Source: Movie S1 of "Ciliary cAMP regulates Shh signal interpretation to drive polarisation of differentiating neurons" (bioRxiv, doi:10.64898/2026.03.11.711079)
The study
The authors use live imaging of chick embryo neural tube slices, and fixed mouse embryos, to ask how the primary cilium of newborn spinal cord neurons takes part in Shh signal interpretation, actin organisation and neuron polarisation.

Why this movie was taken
It follows ciliary cAMP in an unperturbed differentiating neuron during apical process retraction, in a cultured slice of chick neural tube. Cells were electroporated with a membrane marker, mKate2-GPI (magenta), and mRNA for cilium-targeted cADDis (green), a cAMP sensor whose green fluorescence falls as cAMP rises. Neurogenin-2 was added in the electroporations to promote differentiation. There are two panels with the same view: the left appears to be the merge and the right the green channel alone (inferred from the frames). The methods give wide-field z-stacks, 1.5 µm between sections, 10 min between exposures for imaging other than F-actin. The printed clock runs from 0:00 to 6:10, apparently h:min. No scale bar is visible in the frames supplied.

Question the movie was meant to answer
Does the cADDis signal in the primary cilium change over time in a differentiating neuron, and if so, when and where in relation to the cell?

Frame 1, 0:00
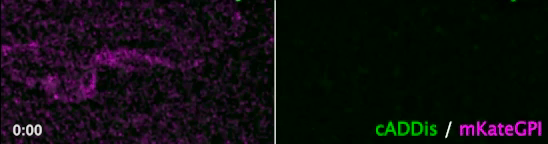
A newborn spinal neuron is in the process of leaving the neuroepithelium. In the chick neural tube, it starts out spanning from the ventricle to the basal surface, its cell body usually lying toward the basal side and a thin apical process tethered to the ventricular surface. Earlier work shows that it detaches by actomyosin-driven apical abscission, shedding its apical tip with the old ciliary membrane while keeping its centrosome (PMC5653239). It then rebuilds a cilium at the tip of the withdrawing process, and later grows an axon (PMC7252506).

The cilium matters because Shh is read there: without ligand, ciliary cAMP and PKA favour Gli repressor formation, whereas Smoothened activation lowers PKA activity. Cilium-targeted cADDis should reveal whether cAMP shifts during this withdrawal, dimming as cAMP rises.

At 0:00, mKate2-GPI faintly outlines an elongated, bent membrane profile, probably the neuron's process and part of its body, though the apical end cannot be assigned yet. No ventricular surface can be made out, so whether this cell is still attached or has already abscised is unknown. No distinct ciliary cADDis signal stands out along it; the only bright spot sits at the field's edge, away from this profile, and may belong to another cell. This absence could mean high ciliary cAMP, but equally too little sensor so far, or a cilium that is disassembled, very short or out of view.

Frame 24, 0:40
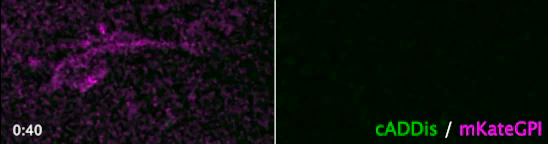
The neuron still keeps a long process and shows no net retraction over these 40 min. mKate2-GPI now separates a broad cell body from a tapering process joined to its upper shoulder, supporting the earlier reading of the bent profile. This is probably the apical process, which would place the ventricle in the direction it points, but its tip is too faint to tell whether it is still attached. Its visible reach varies between exposures without steadily shortening.

The cell body is rounded to angular from 0:10 to 0:30, then looks more elongated and in line with the process at 0:40. Cortical tension or crowding by neighbours could reshape it, though a focus shift could contribute. A bright membrane spot beside the process appears at 0:10 and weakens by 0:30; it may be a membrane cluster or a neighbour's fragment.

No ciliary cADDis signal appears on this cell, so high cAMP still cannot be told from a missing cilium or too little sensor.

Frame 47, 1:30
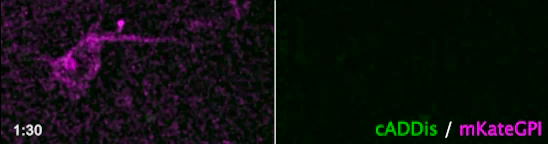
The neuron is still reshaping rather than withdrawing: its apical process narrows to a fine thread, but at 1:30 reaches about as far as at 0:40. Its shorter appearance from 1:00 to 1:20 is therefore not lasting retraction; the thin tip probably fades or leaves focus. The cell body, a rounded mKate2-GPI outline around a dark, probably nuclear interior at 1:00, tapers into the process by 1:20. Cytoplasm or the nucleus may be shifting, perhaps under actomyosin tension, but neither is labelled.

The bright membrane spot persists, looks joined to the process by a short stalk at 1:00 and 1:10, lies against it at 1:20 and stands off again at 1:30. This makes my earlier neighbour's-fragment reading less likely; a mobile, bulb-tipped side protrusion fits better. A faint strand opposite the process at 0:50 may be the basal process.

Neither the spot nor the cell shows ciliary cADDis, so the spot cannot be called a cilium and cAMP remains unreadable.

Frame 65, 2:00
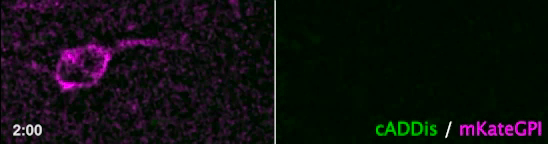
The neuron rounds up its cell body while keeping its apical process. At 1:30 the body tapered broadly into the process; by 1:50 it is plumper with a pointed corner on the far side, and by 2:00 mKate2-GPI traces a compact, nearly closed outline with the process leaving through a narrow, faint neck. Cortical tension drawing cytoplasm or nucleus out of the process base could do this, although the crisper outline may partly reflect better focus.

The membrane label concentrates at the corner opposite the process, perhaps where a basal process inserts or membrane folds. A patch just inside the body persists and may be Golgi or endosomes carrying the GPI-anchored marker.

The side protrusion dwindles by 1:40, leaves only a small spot close to the process at 1:50 and is gone by 2:00, consistent with resorption or loss of focus. The process looks shorter at 1:40 and 1:50 but partly recovers, so retraction remains unproven. Ciliary cADDis is still undetectable, leaving cAMP unreadable.

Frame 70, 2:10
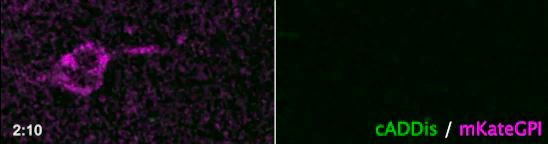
The neuron keeps remodelling its cell body, without clear retraction of its apical process. In ten minutes the compact mKate2-GPI outline has become broader and less even, and the bright corner opposite the process is gone. A fainter, tapering membrane extension now leaves that side, which favours a basal process inserting there over a simple membrane fold, though a different focal plane could also expose it. The cortex may be relaxing after the rounding at 2:00, or the nucleus may be shifting; neither can be measured here.

The intracellular patch persists close to the same flank, as expected of a stable Golgi or endosomal store. The apical process remains visible as a bright segment beyond a very faint neck, with a separate spot farther along its line. That could be a discontinuously labelled thin process or a detached fragment, so one exposure cannot establish abscission.

Ciliary cADDis is still undetectable on this cell, leaving cAMP unreadable.

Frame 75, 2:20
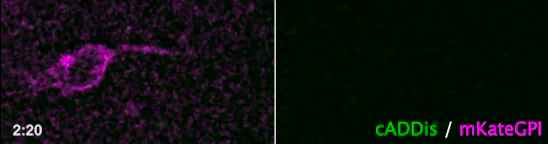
The neuron stretches back out along its apical-basal axis, reversing much of the rounding seen around 2:00. In ten minutes mKate2-GPI goes from an uneven ring to a slanted, spindle-like outline, with one shoulder drawn into the apical process and the opposite side widening into a faint, ragged extension. Tension through both processes, or the nucleus shifting between them, could do this; neither is measured here.

The apical process is again nearly continuous with the body and tapers to a fine tip, reaching about as far as the separate spot did at 2:10. That spot is no longer distinct, which weakens the detached-fragment reading, so neither abscission nor net retraction is supported yet. The basal-side extension is broader than at 2:10, perhaps a basal process base or local membrane spreading.

The membrane-rich patch stays on the same flank, more compact and still compatible with Golgi or endosomes. Ciliary cADDis remains undetectable on this cell, so cAMP is still unreadable.

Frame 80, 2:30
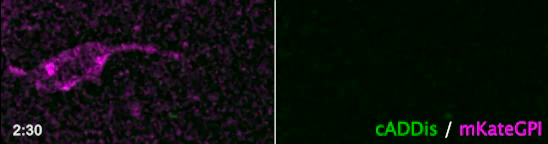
The neuron continues to elongate, now mainly toward its basal side. In ten minutes the spindle-like mKate2-GPI outline becomes a longer, irregular body; its apical shoulder stays almost in place while the membrane-rich patch shifts basally. This suggests that the cytoplasm holding the putative Golgi or endosomes is moving, perhaps with the nucleus, rather than the whole cell sliding.

A distinct membrane segment now lies just beyond the basal end, strengthening the basal-process reading, although a faint gap leaves its connection unproven. A small angular ledge also juts from the body's flank near the apical-process base, perhaps a short protrusion or a point of adhesion to a neighbour. The less distinct dark interior could mean that the nucleus has moved, or simply that more surface membrane is in focus.

The apical process still reaches about as far as at 2:20, ending in a small separate-looking spot, so there is no retraction or demonstrable abscission. Ciliary cADDis remains undetectable on this cell; the faint speck nearby lies clear of its outline.

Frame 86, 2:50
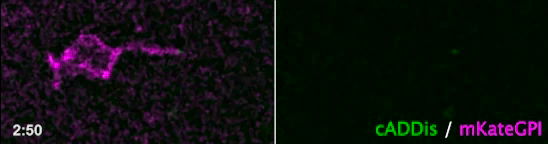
The neuron shows its first candidate ciliary cADDis signal. At 2:50 a small spot coincides with the fine tip of the long process, where a cilium on the apical centrosome would be expected. This strengthens the apical assignment of that process. The tip still reaches about as far as at 2:30, so the signal precedes any clear withdrawal. Lower ciliary cAMP could have brightened the sensor, but so could cilium growth, sensor loading or a focus change, and one exposure cannot separate them. Nor does it show whether abscission has occurred.

The cell body reverses its basal stretch by 2:40, then becomes a compact mKate2-GPI outline around a dark, probably nuclear interior. Its process goes from arched to nearly straight, perhaps under tension. The flank ledge persists as a membrane-rich corner, while a short forked extension appears at the basal end by 2:50, suggesting a dynamic protrusion or branched basal process. The putative Golgi or endosomal patch stays on the basal flank.

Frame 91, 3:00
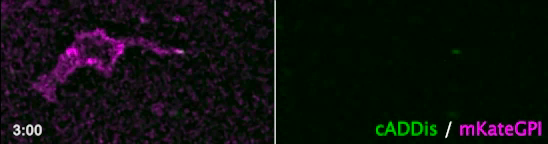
The neuron keeps its candidate cilium at the apical-process tip while pushing out strongly on the basal side. The cADDis spot persists in a second exposure, about two-thirds brighter and in nearly the same place, making noise unlikely and a real ciliary signal more credible. It now overlaps concentrated mKate2-GPI at the tip. Because both labels brighten there, ciliary membrane growth, sensor accumulation or better focus could explain the rise as well as falling cAMP. Growth is plausible, since in earlier work on these neurons the cilium is rebuilt at the tip of the withdrawing process (PMC7252506). The tip has not withdrawn, although the process now bows gently, so tension along it may have eased.

In these ten minutes the short basal fork gives way to a thick, slanted trunk with a flared end. This fits cytoplasm and membrane flowing into a dynamic basal process or leading protrusion, probably actin-driven; nothing yet identifies it as an axon. The body around the probable nucleus stays broad, while its membrane-rich flank corner fades. The putative Golgi or endosomal patch remains near the trunk's base, perhaps positioned to supply membrane.

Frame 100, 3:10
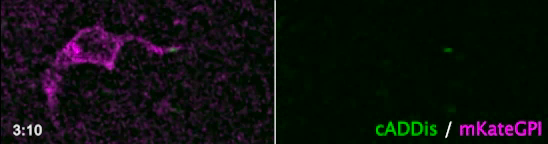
The neuron shows its first hint of apical withdrawal that the candidate cilium shares. In ten minutes the cADDis spot moves a short way toward the cell body, by roughly a tenth of the process length, while the body's apical shoulder stays nearly in place. This fits a cilium carried inward on a retracting tip, but bending of the now wavier process could also shorten its reach, so one step does not prove retraction or abscission.

The spot brightens again, by about 40%, while mKate2-GPI at its position weakens, leaving cADDis just beyond the strongly labelled process. Better focus of the tip membrane therefore explains this rise less well; growth of the cilium, sensor loading, cilium reorientation or lower ciliary cAMP remain possible.

On the basal side, the broad trunk becomes a thinner, curved process with a membrane-rich swelling, probably through cytoskeletal remodelling. The cell body's outline tightens and its flank corner sharpens again, so its fading at 3:00 was temporary. The putative Golgi or endosomal patch stays near the basal process base.

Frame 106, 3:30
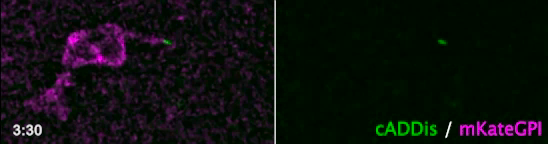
The neuron now supports the withdrawal hinted at before, with the candidate cilium still at the tip of its apical process. By 3:20 the cADDis spot has moved again toward the cell body, whose apical side barely shifts. By 3:30 the spot steps slightly back, but the body shifts apically too, so the process stays about a fifth shorter than at 3:10. Tip retraction and body movement may both contribute; abscission remains unseen.

cADDis dips slightly at 3:20, then becomes brighter and more compact at 3:30 while mKate2-GPI fades along the process. Membrane build-up therefore explains this rise poorly. Lower ciliary cAMP is possible, but so are reorientation of the cilium and focus.

The curved basal process lengthens by 3:20, then gives way to a broad fan behind a faint neck, resembling an actin-rich leading edge, though actin is unlabelled. A second membrane-rich focus appears on the body's flank and persists, with a band extending inward by 3:30, perhaps dispersing Golgi or endosomes, or a surface fold.

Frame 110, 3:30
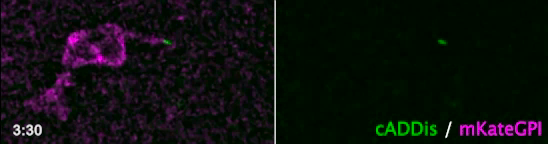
The neuron has no new behaviour to report here: the clock stays at 3:30 and the cell body, basal fan, apical process and ciliary cADDis spot are all unchanged, so this is the same exposure held on screen. The steady cADDis signal therefore says nothing about whether ciliary cAMP is stable, and the unmoved tip does not mean that withdrawal has paused.

The held view does support the cilium reading. The cADDis signal is a short rod rather than a round dot, lying roughly in line with the apical process at the end of its faint mKate2-GPI trace, as expected of a cilium projecting from a centrosome at the process tip. Its brightness at 3:30 remains a single time point, so lower cAMP still cannot be separated from cilium orientation, sensor loading or focus.

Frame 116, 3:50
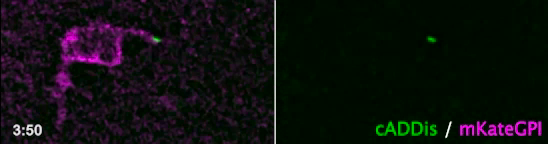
The neuron keeps drawing in its apical process, and the cilium travels with it as its signal climbs. By 3:40 the cADDis spot has stepped toward the cell body while the body's apical side moves, if anything, the opposite way, so the visible process shortens. By 3:50 spot and body shift basally together at nearly constant spacing, more like whole-cell translocation or tissue drift. Over 20 min the process is about a sixth shorter, now thick, arched and continuous, as expected if its membrane is being gathered inward.

Ciliary cADDis gains about 40% between 3:30 and 3:50, rounder at 3:40 and rod-like again at 3:50, so its brightness at 3:30 was not a passing flash. A growing cilium that loads more sensor could give this rise, as could falling ciliary cAMP; in either case nothing suggests a cAMP rise during withdrawal.

Basally, the fan collapses into a trunk clearly joined to the body at 3:40, confirming that it belongs to this cell, then thins to a slender process with a swelling. The internal mKate2-GPI band disperses, and the foci spread along the basal-side cortex, favouring surface folds or mobile endosomes over a fixed Golgi.

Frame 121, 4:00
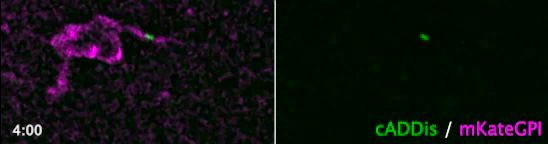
The neuron draws its cilium further in, but the cilium no longer marks the end of the apical process. In ten minutes the cADDis rod moves toward the cell body by about a fifth of their spacing, while the body's apical side barely shifts. A faint mKate2-GPI thread now runs past it toward the presumed ventricle. It may be a trailing retraction fibre, a newly extended protrusion or a thin tip previously too faint to see; alternatively, the centrosome and cilium may be sliding inward within the process. The position of the cilium therefore no longer measures process length, and abscission remains unproven.

Ciliary cADDis holds its level, giving no sign of a cAMP change as the cilium moves.

The boxy body becomes irregular, with a basal point and an apical shoulder, as expected of uneven cortical tension. Membrane label gathers into two compact foci along the flank, perhaps folds or endosomes, while the basal process shortens to a bulb-ended stub, suggesting continued protrusion and retraction there.

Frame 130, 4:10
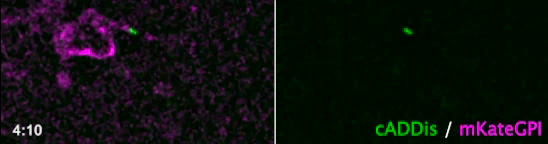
The neuron makes its fastest inward step so far: over ten minutes the cilium closes about a third of its remaining distance to the cell body. The body's apical edge also shifts basally, but by less than half as much, so whole-cell movement cannot account for it. The membrane thread beyond the cilium has mostly gone, leaving one faint mKate2-GPI spot behind it. This favours a trailing fibre being resorbed or breaking up over a newly extending protrusion, though loss of focus remains possible.

Ciliary cADDis stays a bright rod of similar intensity, so this faster step comes with no evident change in ciliary cAMP.

The body rounds up, losing its basal point, while its two flank foci merge into a band following the cortex. That supports a surface-membrane accumulation or folds over a compact Golgi. The basal stub loses its visible neck, leaving a bulb standing apart; the link is probably thinned or out of focus, and severing is not shown.

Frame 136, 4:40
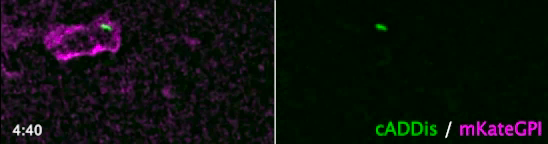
The neuron has now drawn its cilium back to the cell body, so the long apical process seen earlier is largely withdrawn. It happens in two steps. By 4:20 the body's apical side advances while the cADDis rod stays almost in place, so the gap closes mainly through body spreading. Over the next 20 min, to 4:40, the rod moves well inside the apical part of the mKate2-GPI outline, whose edge shifts back only slightly. The cilium and its presumed centrosome have therefore moved relative to the body, probably as the last of the process is absorbed. The cilium could lie on the body's surface or in a membrane pocket, since depth is not resolved.

Ciliary cADDis gains about 40% between 4:10 and 4:40 and the rod becomes roughly a fifth longer, as expected of a cilium still being rebuilt; in earlier work it lengthens progressively during process withdrawal (PMC7252506). Tilting into the image plane could also lengthen it. Nothing suggests a cAMP rise on arrival.

The body lengthens toward the former process, and the strong membrane band persists along one flank. A faint strand below the body at 4:20 favours a thinned basal link over severing, but strand and bulb are undetectable by 4:40, through resorption or loss of focus.

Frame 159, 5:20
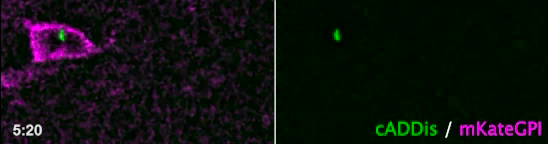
The neuron is now moving its cilium across the cell body, away from the pole of the withdrawn process, while the whole cell shifts basally. By 4:50 the cADDis rod has slid along one flank by about a third of the body's length, its largest single step and about twice the shift of the body itself. It then lags while the body slides on basally, until by 5:20 a second step brings it near mid-body. Translocation or drift cannot explain both steps; the centrosome is probably repositioning, perhaps around the nucleus.

The rod lies along the membrane through 5:10, then turns crosswise, clear of the outlined edge. It could sit on an upper or lower surface or in a pocket. Ciliary cADDis stays at its high level or creeps up, so no cAMP rise is evident during this relocation.

A thin apical extension reappears at 5:00 and becomes a taper, without the cilium at its tip. It may be a last remnant of the process or a new protrusion. Faint basal strands at 4:50–5:10 suggest a persisting basal link, while mKate2-GPI concentrates along the basal edge, flattened by 5:20, perhaps under cortical tension.

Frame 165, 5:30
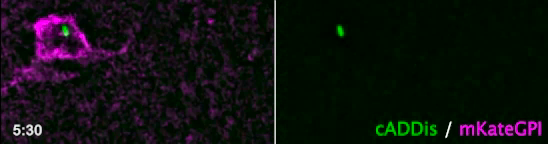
The neuron gathers its body back into a compact shape while its cilium, after crossing the cell, holds its place. Within ten minutes the broad apical taper collapses into a boxy mKate2-GPI outline, leaving a fine, curved thread that reaches farther than the taper did. This could be a trailing fibre left as cytoplasm is pulled back, or a new thin protrusion; the cilium is not in it.

The cADDis rod shifts slightly apically and sideways, but so does the body, and it keeps nearly the same distance from the basal edge. The centrosome has therefore probably paused. The rod tilts a little and stays bright, giving no sign of a cAMP rise. One end now overlaps membrane label, perhaps ciliary or pocket membrane.

A faint, fan-like sheet with a strand running basally now almost meets a basal corner of the body. It strengthens the case for a persisting basal process, though a neighbour could contribute. Membrane label shifts from the whole basal edge toward its opposite corner, suggesting continued cortical remodelling.

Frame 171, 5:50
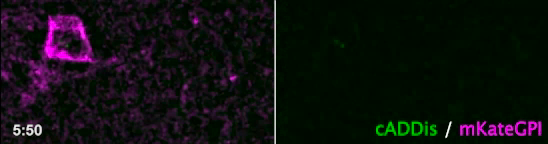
The neuron abruptly loses nearly all its ciliary cADDis signal, about an hour after the cilium reached the cell body. At 5:40 the rod is still bright but has swung from crosswise to nearly in line with the apical-basal axis near mid-body, probably as the centrosome reorients. By 5:50 the signal has fallen by nearly 90%, leaving two faint specks close by, about one rod length apart. The drop is too sudden for ordinary bleaching, and a sharp mKate2-GPI outline argues against whole-cell defocus.

A steep rise in ciliary cAMP is therefore a strong candidate, after withdrawal rather than during it. However, so complete a loss may not be a sensor response alone, and the membrane signal overlapping the rod at 5:40 disappears too. Cilium shortening, disassembly or movement out of the imaged depth could contribute; later exposures will test recovery.

A thin neck joins a bulb to the basal corner at 5:40, firmly supporting a persisting basal process; it blurs into a diffuse patch by 5:50. The apical thread also shortens and fades, while the body stays compact.

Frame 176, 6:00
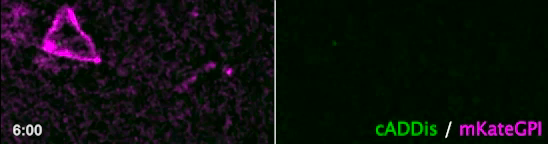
The neuron keeps its ciliary cADDis signal low for a second exposure. Only one of the two faint specks remains, now beside the membrane-rich basal corner. Sustained loss makes a one-exposure focus lapse less likely and still fits high ciliary cAMP after apical withdrawal. However, so small a remnant leaves cilium shortening, disassembly or sensor loss open. If the speck marks the cilium or its base, the centrosome may be nearing the site where the basal process inserted, but it is too weak to track confidently.

The body pulls from a boxy into a triangular shape, its sharp mKate2-GPI outline again arguing against whole-cell defocus. The far flank draws out to a point, probably through cortical tension between local anchor points. The apical thread is gone and its corner ends in a bright membrane tip, as expected if the thread was resorbed. The diffuse basal patch shrinks, so no growing axon is evident. A faint segment far toward the ventricle is not visibly connected to this cell.

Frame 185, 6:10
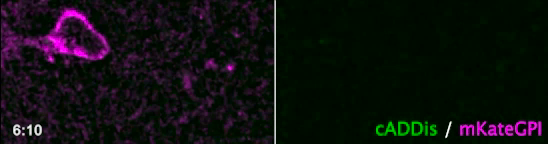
The neuron ends the movie with ciliary cADDis almost extinguished and a basal process visible again. The signal stays low in a third exposure, with only a barely detectable trace near the base of that process. This makes a brief focus lapse still less likely and fits sustained high ciliary cAMP after apical withdrawal, about 1 h after the cilium reached the body. Without recovery or a second ciliary marker, however, cilium disassembly or sensor loss remains possible. If the trace is the cilium, it has moved basally, but it is too weak to track.

In ten minutes the triangular body becomes a rounded teardrop and its pointed apical corner smooths, as if local cortical tension relaxes. mKate2-GPI stays concentrated at the basal corner, where a process with a short side spur now leaves the body. The shrinking patch at 6:00 was therefore weak evidence against basal outgrowth. This may be a nascent axon or leading process, or a persisting one back in focus.

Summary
A newborn spinal neuron must withdraw its apical process and repolarise, while its cilium, carried by the centrosome, relays Shh through local cAMP and PKA. Until about 2:40 this neuron reshapes its body repeatedly but keeps its long apical process, with no detectable ciliary cADDis. At 2:50 a candidate cilium appears at the process tip. Withdrawal starts around 3:10–3:20 and is fastest at 4:00–4:10. By 4:40 the cilium overlies the cell body, although thin apical extensions reappear and are lost by 6:00. The cilium then crosses the body, with its largest single step at 4:40–4:50, and lies near its middle at 5:20. cADDis climbs about ninefold from 2:50 to 5:30 as the rod lengthens, as expected of a cilium being rebuilt (PMC7252506). It then collapses by 5:50 and is barely detectable at 6:10. Meanwhile the basal side cycles through trunk, fan, bulb and thin process, and ends with a process leaving a membrane-rich corner. Actomyosin tension probably drives much of the reshaping, but was not imaged. Abscission itself was never seen.

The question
Yes, the ciliary cADDis signal changes; how much of that is cAMP is only partly answered. It is undetectable at first (0:00, 2:20), appears at the apical-process tip at 2:50 before clear withdrawal, and rises steadily during retraction (3:30) and on the cell body (4:40). The rise need not mean falling cAMP, since cilium growth and sensor loading would give it too. The signal falls by nearly 90% between 5:40 and 5:50, about an hour after the cilium arrives, and stays low at 6:00. This fits a rise in ciliary cAMP after withdrawal, basal to the cilium's earlier path, and is the authors' reading in their movie title. Other movies of the study support it. In the DMSO control the signal also drops late, at 5:50–6:00, while cilia at the ventricle stay visible, and in the luciferase control the ciliary spot fades by 4:40. With GPR161 knockdown or the Smoothened agonist SAG, the cilium remains detectable on the cell body to the end. Each is a single example with its own display scale. The movie alone cannot prove a cAMP rise: it lacks a cAMP-insensitive ciliary reference, and ciliary disassembly or movement out of the imaged depth could contribute.

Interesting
1. The cilium crosses the cell body before its signal falls (4:40–5:40). The centrosome may be moving toward a future axon site. I am confident of the movement, less so of its destination, because the late trace near the basal process is too weak to track. In the luciferase control, though, the ciliary spot crosses the body and comes to lie beside the base of a growing axon (4:10–4:20). Label the centrosome and an early axon marker, and follow cells longer.

2. A membrane thread extends beyond the cilium at 4:00 and mostly disappears by 4:10. The centrosome may slide inward inside the process, leaving a retraction fibre. Confidence is moderate to low, since the thread is faint. Image centrin, microtubules and membrane at higher speed, then perturb dynein or myosin II.

3. The basal side protrudes and collapses repeatedly during apical withdrawal (3:00–4:10). Membrane and cytoplasm may be redistributed between the poles, or the neuron may be probing before axon growth. I am confident of the remodelling, but not of any coupling. Correlate basal area with apical length across cells, with F-actin imaging and local laser cutting of the apical process.

